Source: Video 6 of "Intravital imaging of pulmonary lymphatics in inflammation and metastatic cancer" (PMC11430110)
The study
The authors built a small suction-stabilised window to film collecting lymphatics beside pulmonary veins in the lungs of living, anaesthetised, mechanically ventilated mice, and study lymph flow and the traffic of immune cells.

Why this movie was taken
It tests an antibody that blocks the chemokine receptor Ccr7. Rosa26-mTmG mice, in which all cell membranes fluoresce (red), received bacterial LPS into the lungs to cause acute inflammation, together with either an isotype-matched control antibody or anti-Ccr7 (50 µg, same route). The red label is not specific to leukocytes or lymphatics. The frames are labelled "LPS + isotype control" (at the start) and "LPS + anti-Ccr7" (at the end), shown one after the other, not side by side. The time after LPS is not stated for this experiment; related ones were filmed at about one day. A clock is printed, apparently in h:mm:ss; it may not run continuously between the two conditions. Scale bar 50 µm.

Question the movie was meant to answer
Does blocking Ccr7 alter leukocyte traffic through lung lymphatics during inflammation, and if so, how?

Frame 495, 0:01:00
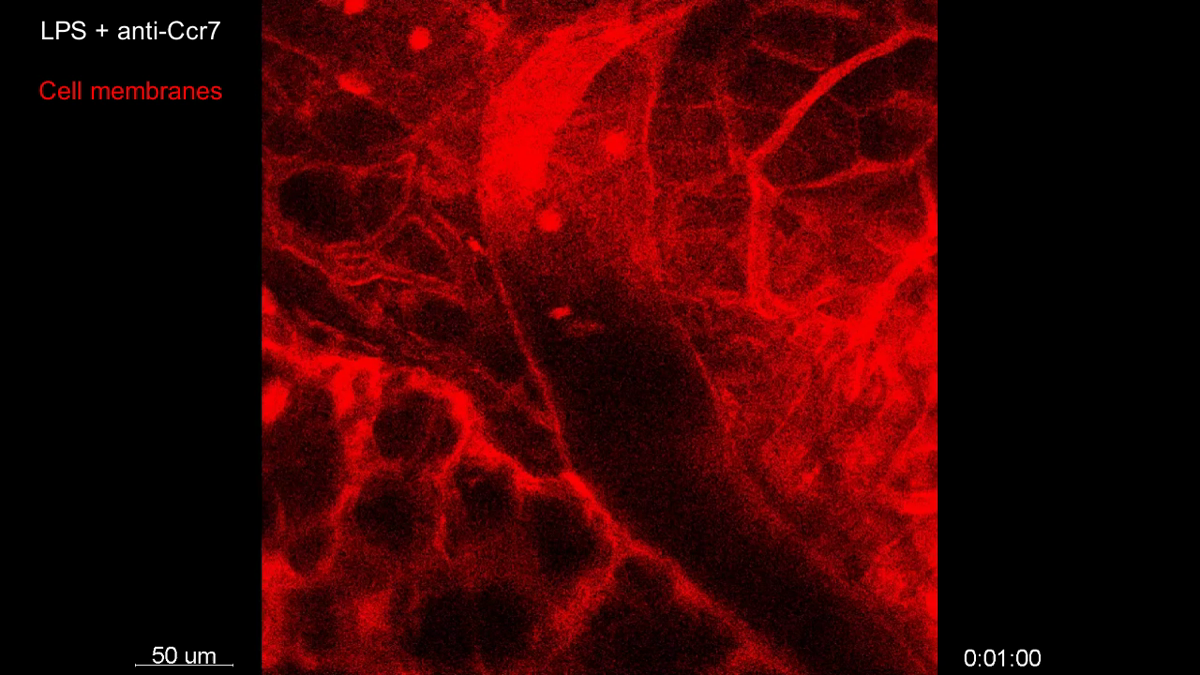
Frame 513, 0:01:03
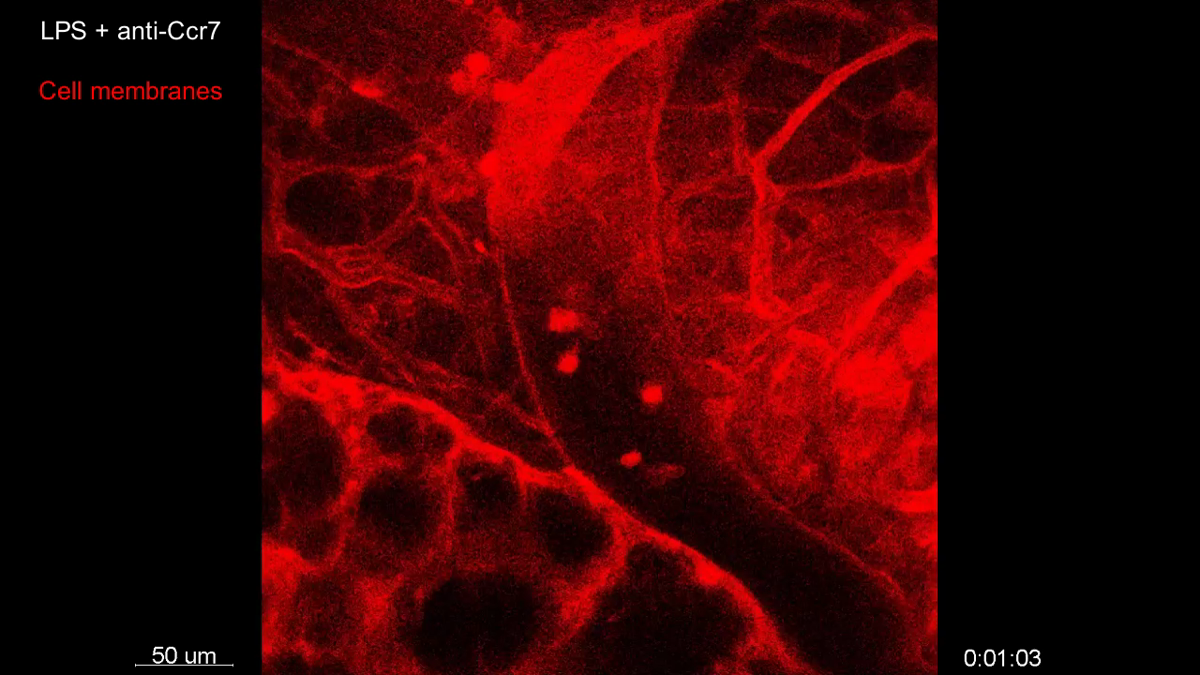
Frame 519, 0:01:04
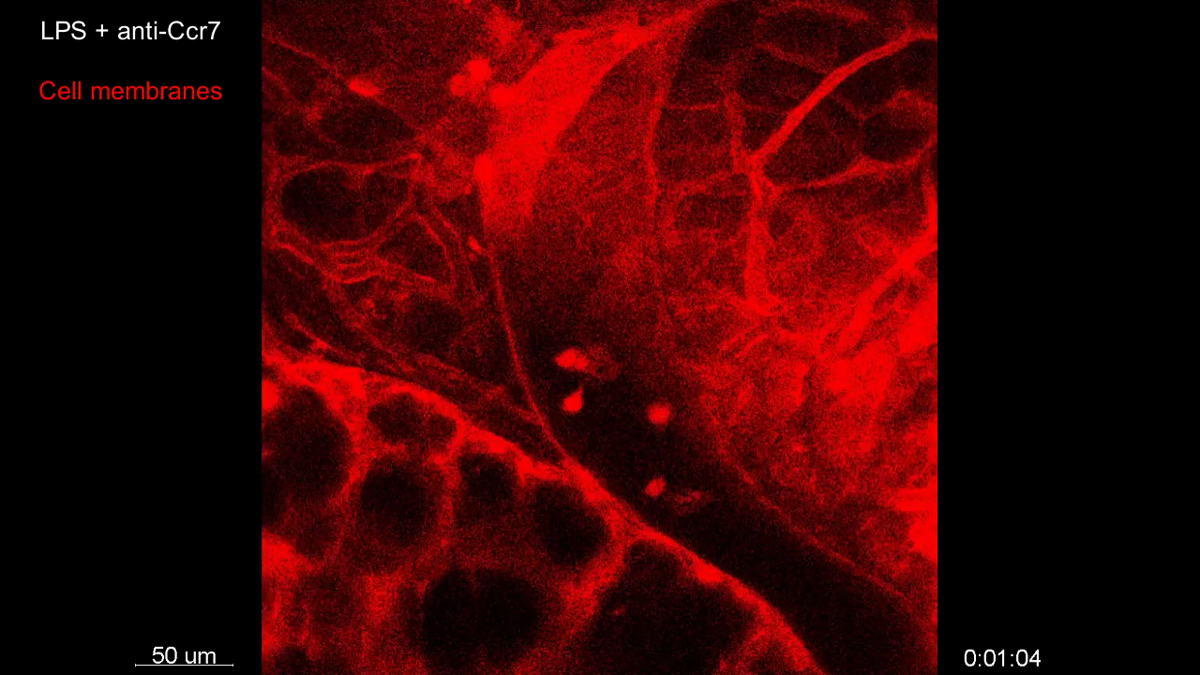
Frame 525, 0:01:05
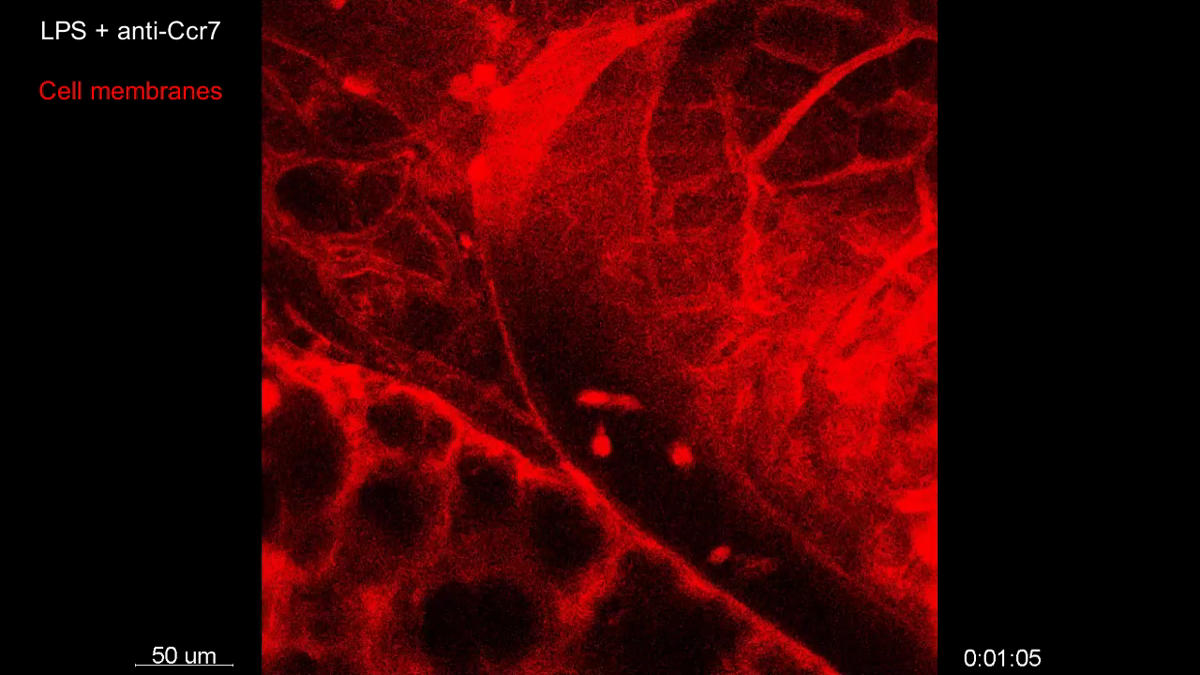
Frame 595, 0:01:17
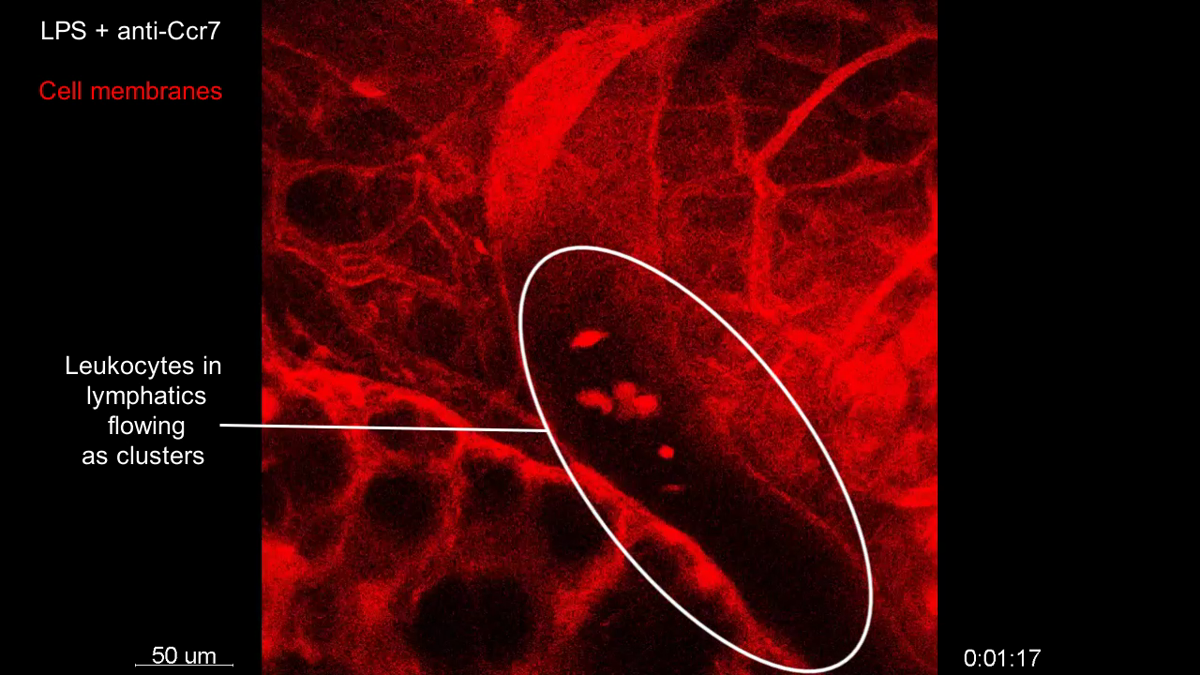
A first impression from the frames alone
Leukocytes wait at a fixed junction and leave together, as if a gate opens. Seen: round cells gather beside the mass from about 0:01:02, stay for about 10 seconds while cells in the channel keep moving, vanish near 0:01:14, and a cluster of similar size appears on the channel side within about two seconds. Established: lymphatic valves hold lymph until upstream pressure exceeds downstream pressure. Inference: the mass may hide a valve, sphincter-like narrowing or muscle-rich wall that collects cells into batches. That would make clusters by mechanics without needing Ccr7 blockade to change cell adhesion. Identity across the mass is not tracked, so the waiting cells may not be the emerging ones.

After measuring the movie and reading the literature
One immune-cell clump stalls, then moves on
In one lung lymph vessel, one clump of immune cells stalled for about eleven seconds at a fixed spot and then moved on together, but it was already a clump before it stopped, other cells got past, and nothing shows that a gate opened.

What is missing comes first. No valve, constriction or adhesion could be tested here: there is one red channel and one optical plane. My attempt to see the mass open and close failed, because cells at its edge disturbed the measurement. The comparison with the isotype part also failed, through tissue motion and drawn labels. Everything about cause is therefore inference.

The event itself is real, and it is one event in one mouse. After removing repeated frames, a touching group of cells meets the left edge of the bright mass at about 1:03 and stays about 11 seconds, creeping 3 µm/s. It can then be followed faintly through the mass and enters the channel at about 1:15, moving 74 µm/s. The waiting and emerging groups are very probably the same, though single cells are not identified.

During the first six seconds of the stall, one tracked cell downstream covered 131 µm while the group covered 15 µm. Holding was therefore probably local, although lumen width may account for part of the difference. One faint blob appears to cross during the wait, so the site was probably not sealed. At least four other passages at the same place had no long stall: two took about two seconds, and two lone cells lingered three to five.

Faster lymph accompanied the release: the median channel speed was 45 µm/s at that time. But the evidence that speed decides who waits is weak. The group stayed while the channel cell moved 23-40 µm/s, and later cells both crossed and lingered at almost equal median speeds, 37.5 and 36.5 µm/s. Release could itself produce the fast spell.

The first reader proposed that stopping makes the clusters. In the one group counted, about three cells already touched before it stopped and four or five did afterwards. The stop may have enlarged this clump but did not start it. The published version of the study suggests antibody agglutination through Fc receptors, which this movie cannot test.

No other movie gives a proven match. In a wild-type LPS mouse, objects persist beside a narrowing, but they could be successive cells. The preprint's Fig. 4 and text report and count clusters without describing a stall and release at a fixed site. What remains is one well-followed case of temporary holding, cause unknown. Group sizes counted on both sides of such sites, in isotype and treated lungs, with a valve marker, would decide it.

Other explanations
1. A lymphatic valve or flap that opens (about 25%). For: valves are common in these vessels, and the site is fixed. Against: no leaflet is resolved; one probable leak; at least 4 passages without a long stall. The edge measure was confounded by the cells themselves, so valve movement remains untested.
2. Brief adhesion of antibody-agglutinated cells to the wall (about 15%). For: the published version suggests Fc-receptor agglutination, and the preprint reports rolling and adhesion in these lymphatics. Against: lone cells linger here too (2 seen). Adhesion was not measured.
3. Muscle narrowing (about 5%). The paper reports no contractions in steady state; lumen calibre here was not measured reliably.
4. Artefact: repeated frames, ventilation aliasing, out-of-plane motion (about 5%). Repeats were removed. A slow apparent ~6.6 s tissue swing, probably aliasing, affects single-step speeds but is unlikely to give an 11 s hold.
On cluster origin: in this one group the stall did not start the cluster; it may have added one or two cells. Other groups were not counted on both sides.

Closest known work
PMC11837973 (opened, passages): nearest paper, the published version of this study. Same experiment and clusters, attributed to probable Fc-receptor agglutination. What is left: one stall and joint release at a fixed site, with the group touching beforehand.
PMC11430110 (opened): the preprint; see source-paper field.
PMC11141778 (opened, passages): simulation of leukocyte transit through valved, contracting lymphatics, with transient flow and cell deformation near valves. Differs: a model, contracting walls; the passages I read do not describe groups held and released.
PMC6440485 (search abstract only, not opened): cells arrest or cluster in lymphatic capillaries of inflamed ear skin; different vessel and mode of movement.

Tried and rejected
Repeated frames removed. The idea that waiting and emerging groups differ was not supported. The idea that the whole stream stopped does not fit the first 6 s of the stall, though the channel did stop later, at 9.8-10.9 s. The mass-edge measure was inconclusive: cells at the edge moved the measured edge by tens of pixels. Flow as the trigger was not upheld across passages. Automatic channel speed is coarse, with wrong matches including negative values, so medians only. My automatic 'leak' track after 571 probably mixes two cells, so its 32.5 µm/s net speed is not used. In wild type, objects persist near the narrowing until about 48 s but centroids jump and merge; replacement by new cells cannot be excluded, so my earlier wording of a hold there is withdrawn. The isotype kymograph is spoiled by tissue motion and labels, so a matching stall in isotype is neither shown nor excluded.

